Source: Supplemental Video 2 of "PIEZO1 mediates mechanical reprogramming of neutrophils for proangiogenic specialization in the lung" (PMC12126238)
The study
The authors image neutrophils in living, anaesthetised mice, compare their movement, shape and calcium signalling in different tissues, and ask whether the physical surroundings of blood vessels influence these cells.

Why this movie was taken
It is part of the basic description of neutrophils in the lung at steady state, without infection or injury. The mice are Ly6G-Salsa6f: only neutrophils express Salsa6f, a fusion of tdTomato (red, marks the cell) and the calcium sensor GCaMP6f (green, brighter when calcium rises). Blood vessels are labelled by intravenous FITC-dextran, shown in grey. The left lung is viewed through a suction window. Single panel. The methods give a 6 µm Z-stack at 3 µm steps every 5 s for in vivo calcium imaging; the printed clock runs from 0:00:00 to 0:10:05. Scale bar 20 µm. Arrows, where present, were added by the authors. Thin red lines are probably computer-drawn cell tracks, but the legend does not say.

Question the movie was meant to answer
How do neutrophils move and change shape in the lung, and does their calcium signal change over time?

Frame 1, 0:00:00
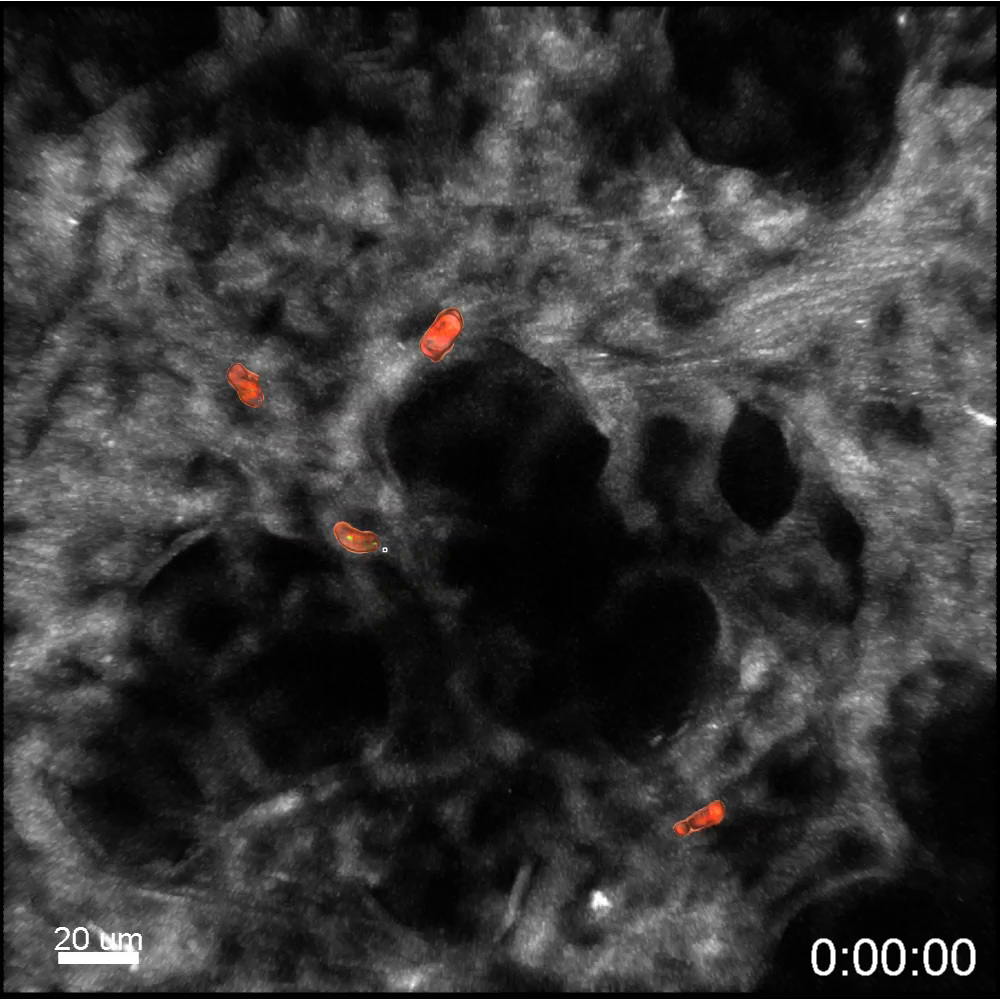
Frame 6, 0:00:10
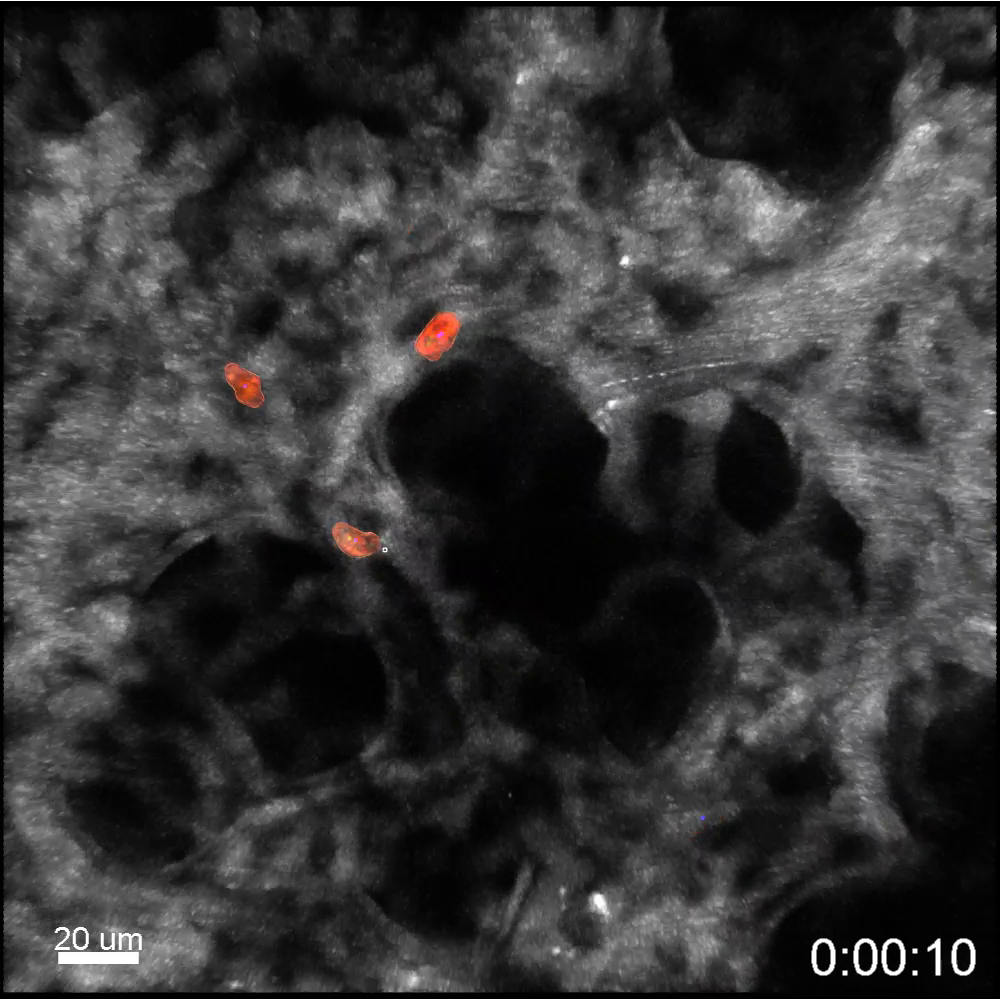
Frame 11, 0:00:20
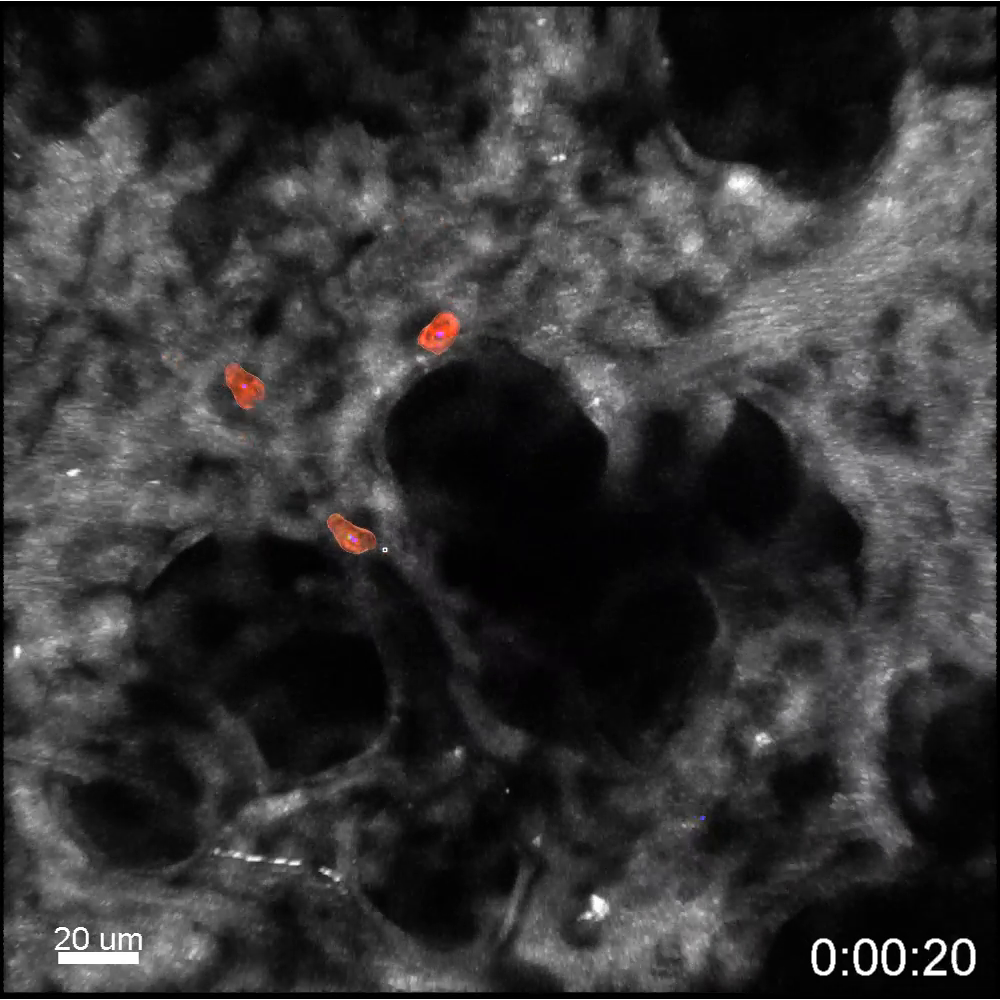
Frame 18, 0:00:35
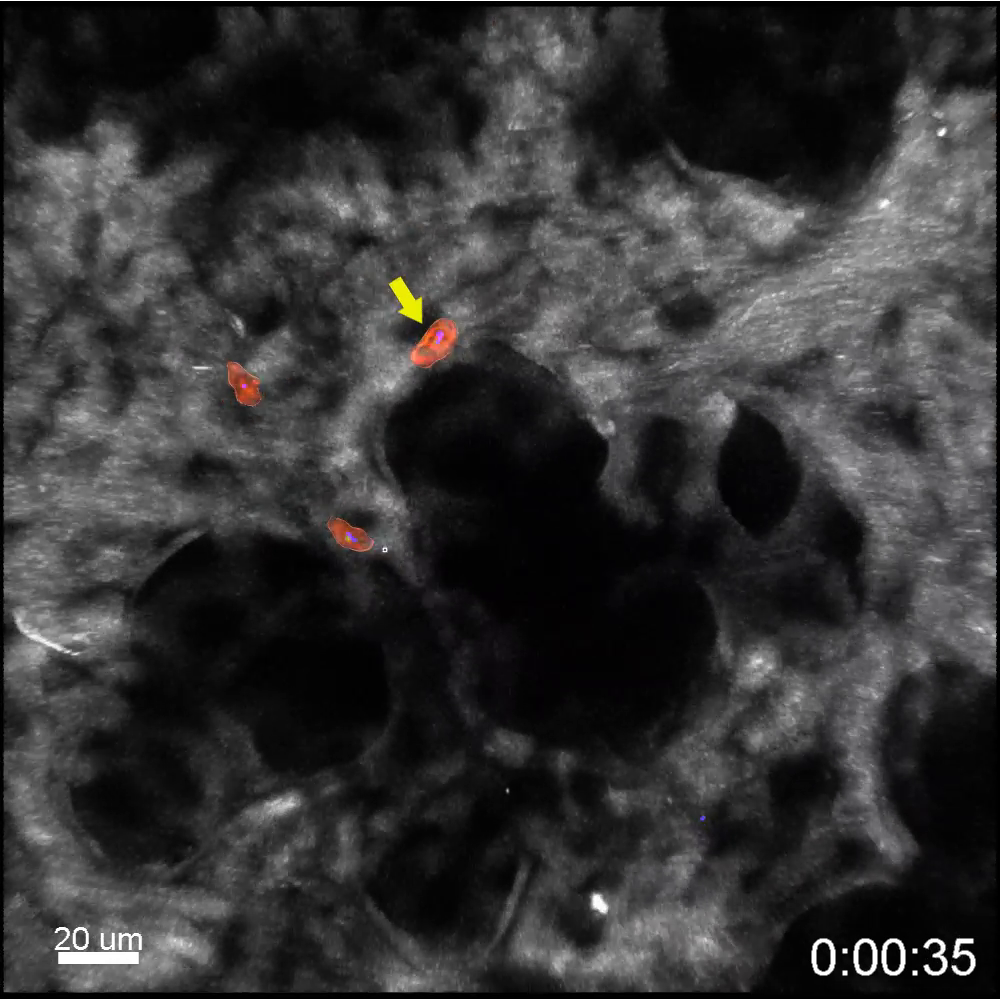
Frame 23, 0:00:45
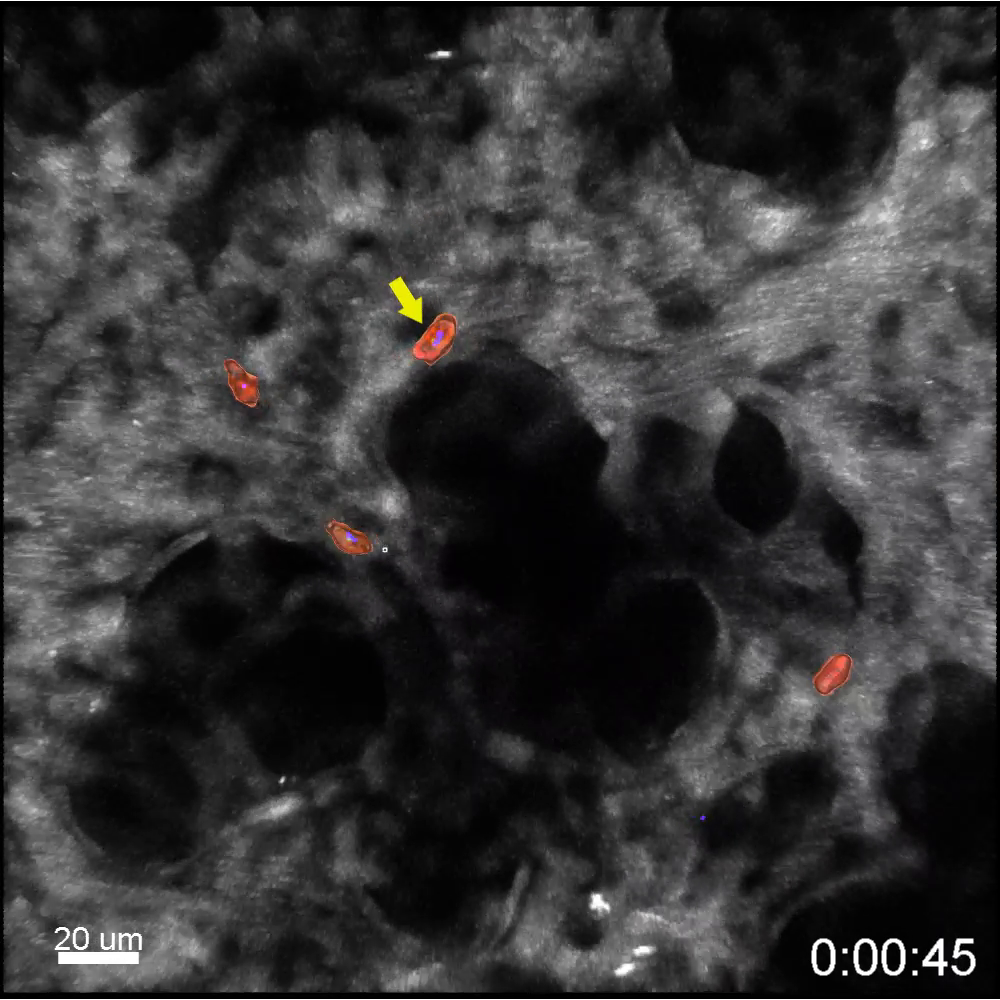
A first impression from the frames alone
A dye-excluding, tdTomato-negative feature occupies the bottleneck for about 3:40, then vanishes abruptly before neutrophils gather there. Seen: the kymograph has a narrow dark band from the start to about frame 108 (about 3:40). It ends abruptly, and lasting neutrophil occupancy begins at nearly the same position around 4:30-4:50. A second dark band lower on the line continues, which argues against a simple field-wide depth jump. Established: the reporter marks only Ly6G cells, so monocytes, lymphocytes and red cells are visible only as dye voids. Inference: an unlabelled leukocyte or red-cell stack may have plugged this segment, and its departure may have opened a path that then collected neutrophils. The notes treat the site as empty before the neutrophils arrive.

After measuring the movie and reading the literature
A small dark lung spot suddenly clears
One few-micrometre dark patch in the dye-filled lung capillary bed cleared within about 5 seconds, roughly 50 seconds before a neutrophil settled beside it, but the movie cannot tell whether a hidden cell left, a capillary filled or the tissue moved slightly in depth, and a link to the neutrophil is not shown.

The lead was that a dark, unlabelled object sat in a lung capillary for 3:40, left, and let neutrophils gather. The tests that would settle it, separate Z-planes and a label for other cells, do not exist for this movie; cause and consequence are therefore untested.

What fails. The dark band is not an object that disappears. It is part of an oblique seam about 30 um long and 3.5 um wide, probably a gap between capillaries or a septal edge (inference). Most of it stays: just below the changed patch, contrast is 0.37 before and 0.33 after. The site was also not untouched: a neutrophil lay about 7 um away at frame 39 while the band was intact.

What holds, for one patch. An area of about 4 x 6 um in the seam was dark in all 44 unique steps to frame 107 and clear by frame 109, one 5 s step later. It stayed clear for 45 s until a neutrophil arrived at frame 131, and was clear in the few late frames that could be read. It survives drift correction and is not a repeated frame or keyframe.

How unusual. Brief flips between dark and bright are common, 52 losses and 49 gains. But patches dark for at least 30 steps that then stay clear number only three, and this is the largest.

Explanation. I first favoured a small tissue shift because sideways drift begins just before, over frames 99-104, and the slab is thin. A direct test went against it: the surroundings changed no more than usual, at the 15th percentile. A very local change of shape or depth remains ~38%, a capillary filling with dye ~30%, departure of an unlabelled cell ~25%, and line or processing artefact ~7%. Patch size fits a cell; the continuous seam and lack of any outline speak against one.

Link to neutrophils. One of three strict losses was followed by a neutrophil, and that is the selected case. Under looser limits it was 3 of 11 losses against 0 of 10 gains, and with another detector 10 of 39 against about six expected. The direction favours a link but the numbers are too small and not independent. I give it under 8%.

Literature. The source figures and supplements viewed do not discuss it. The nearest paper opened, PMC7843704, covers leukocytes trapped in lung capillaries; what is left is a single, unexplained local clearing. No other movie could test it.

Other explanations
1. An unlabelled leukocyte or stalled red cell left the patch: ~25%. For: ~4 x 6 um is cell-like; sharp, lasting and local; surroundings unchanged. Against: dark material is continuous with the seam and of the same width; no outline and no cell seen leaving.
2. Sampling-line drift, keyframe or tracking artefact: ~7%. Against: loss survives drift correction and no keyframe is there. It explains only why the kymograph seems to show a whole object vanishing.
3. Causal link, clearing let neutrophils gather: under 8%, whichever rival caused the clearing. Neutrophils followed 1 of 3 strict losses, the one being this selected case. Under looser limits 3 of 11 losses with no neutrophil beforehand were followed, against 0 of 10 gains. With the first detector it was 10 of 39 losses against 16% for matched dark pixels, about 6 expected. The direction favours a link, but events are few, not independent, and no significance is claimed.

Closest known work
Nearest: PMC7843704 (passages opened), lung intravital review: leukocytes trapped in capillaries and lower functional capillary density in sepsis; suction windows limit motion artefacts. Same: capillary blockage in living lung. Differs: inflamed lung, and no clearing followed by a neutrophil in the passages read. PMC13419584 (passages opened): same type of reporter, motion-stabilised inflamed lung; neutrophils stop and deform; no dye-void event in the passages read. PMC5234697 (passages opened): artificial alveolar network; says white cells may block and reroute paths; in vitro. PMC10495839 (abstract opening only): transient capillary stalls detected in brain by volumetric imaging. What would be left as new is one unlabelled local clearing in uninflamed lung, with unproved cause.

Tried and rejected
My first conclusion, that a shift of tissue made this an ordinary flip, was cut back: the surroundings did not change and long-dark patches that clear are rare, 3 in the movie. Rejected: repeated frames or keyframes; whole-field jump, field correlation 0.95-0.97 throughout; sampling-line drift alone. The apparent return of darkness at frame 131 is a neutrophil lying there. Traced seam values below y~370 ran into the image border and were discarded.

